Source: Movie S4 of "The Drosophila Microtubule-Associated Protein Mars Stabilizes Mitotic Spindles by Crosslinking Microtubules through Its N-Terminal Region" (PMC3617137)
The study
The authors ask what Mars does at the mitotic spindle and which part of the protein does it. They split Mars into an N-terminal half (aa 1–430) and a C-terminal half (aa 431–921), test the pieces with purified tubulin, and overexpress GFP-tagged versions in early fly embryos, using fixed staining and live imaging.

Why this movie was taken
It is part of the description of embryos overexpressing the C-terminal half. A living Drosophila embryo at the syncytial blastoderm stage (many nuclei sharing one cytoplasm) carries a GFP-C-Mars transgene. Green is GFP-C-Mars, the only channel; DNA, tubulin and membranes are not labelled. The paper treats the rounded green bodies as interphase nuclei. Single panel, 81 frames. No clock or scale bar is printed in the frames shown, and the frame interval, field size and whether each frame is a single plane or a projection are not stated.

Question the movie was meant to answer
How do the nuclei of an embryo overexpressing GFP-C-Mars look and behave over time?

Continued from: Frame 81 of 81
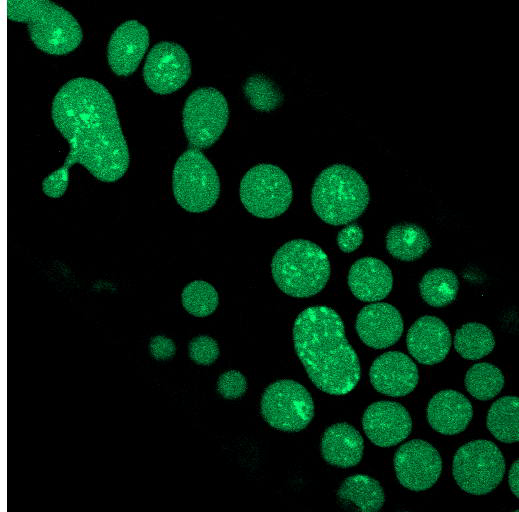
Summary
A syncytial embryo's nuclei share one cytoplasm, and normally cytoskeletal barriers and envelope cycles keep them separate and synchronized. Here GFP-C-Mars stays concentrated in nuclei throughout, so their envelopes are probably largely intact, and no spindle appears. No clock is given, so times are frame numbers.

At frame 1 the array is already disordered: nuclei are unequal and unevenly spaced, and one is giant and lobed. The shared layer converges until about frame 26, spreads from 31 to 65, then shears sideways. Cytoplasmic flow or cortical movement, plus a focal plane that becomes shallower until about frame 25 and then deeper, probably explains this and much of the fading and reappearance.

Nuclei also become linked. The outermost scattered pair keeps a dark boundary through 52 and then loses it from one side, becoming continuous by about 58. A flattened cluster pair is bridged at one corner around frames 5–8, shows a clear gap from 12 to 32, and is continuous from 41 on. Another scattered pair touches faintly near 71 and shares a neck at 79–81; a tiny nucleus is bridged to a large one at 68–74, then only weakly. The giant's thread to a small companion is lasting from about 55. Many nuclei end larger, but overall not more speckled.

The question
The movie answers partly. Nuclei in this embryo are irregularly spaced and unequal from frame 1, drift with their shared layer, and keep GFP-C-Mars inside without visible mitosis through frame 81. That absence is informative: in the companion movie of the same fragment (Movie S3), well-separated nuclei lose about four fifths of their signal, form spindle shapes and give daughter nuclei. Some neighbours appear to fuse. The outermost pair is the strongest case, because the neck opens and widens while both profiles change little in size. The cluster pair is weaker, since its link was partly visible early and follows section depth.

The movie cannot show how the original disorder arose, establish arrest without a frame interval, or exclude links entering focus. With no embryo lacking the fragment, it also cannot attribute these defects to C-Mars.

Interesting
1. Joining within an interphase-like state. Linked pairs keep GFP-C-Mars nuclear, so envelopes may merge without mitosis. In *maternal haploid* fly embryos, by contrast, nuclei fuse when chromosomes collide in metaphase or anaphase (PMC5374399), so old mitotic links only now coming into section are the main rival. Moderately sure of joining for the outermost pair, less for the others. Test with an envelope marker, volumetric imaging, and photobleaching one lobe; recovery from the other would show continuity but not how it arose.

2. Unequal growth. The large nucleus beside the tiny one widens by about a quarter between frames 1 and 81, its tiny neighbour by about a tenth. Most of the widening comes at 37–50, when the section deepens, so focus may account for much of it. Extra DNA could add to it: nuclear growth rises with DNA content in fly embryos (PMC5374399). Fairly sure of the change, unsure of the cause. Measure volumes and DNA content.

3. A tethered companion. The giant's small neighbour becomes pear-shaped toward a persistent thread (55–81), perhaps a remnant of failed chromosome separation. Moderately sure of the tether, unsure of its origin. Image histone and lamin through the preceding mitosis, then cut the thread by laser and look for recoil.

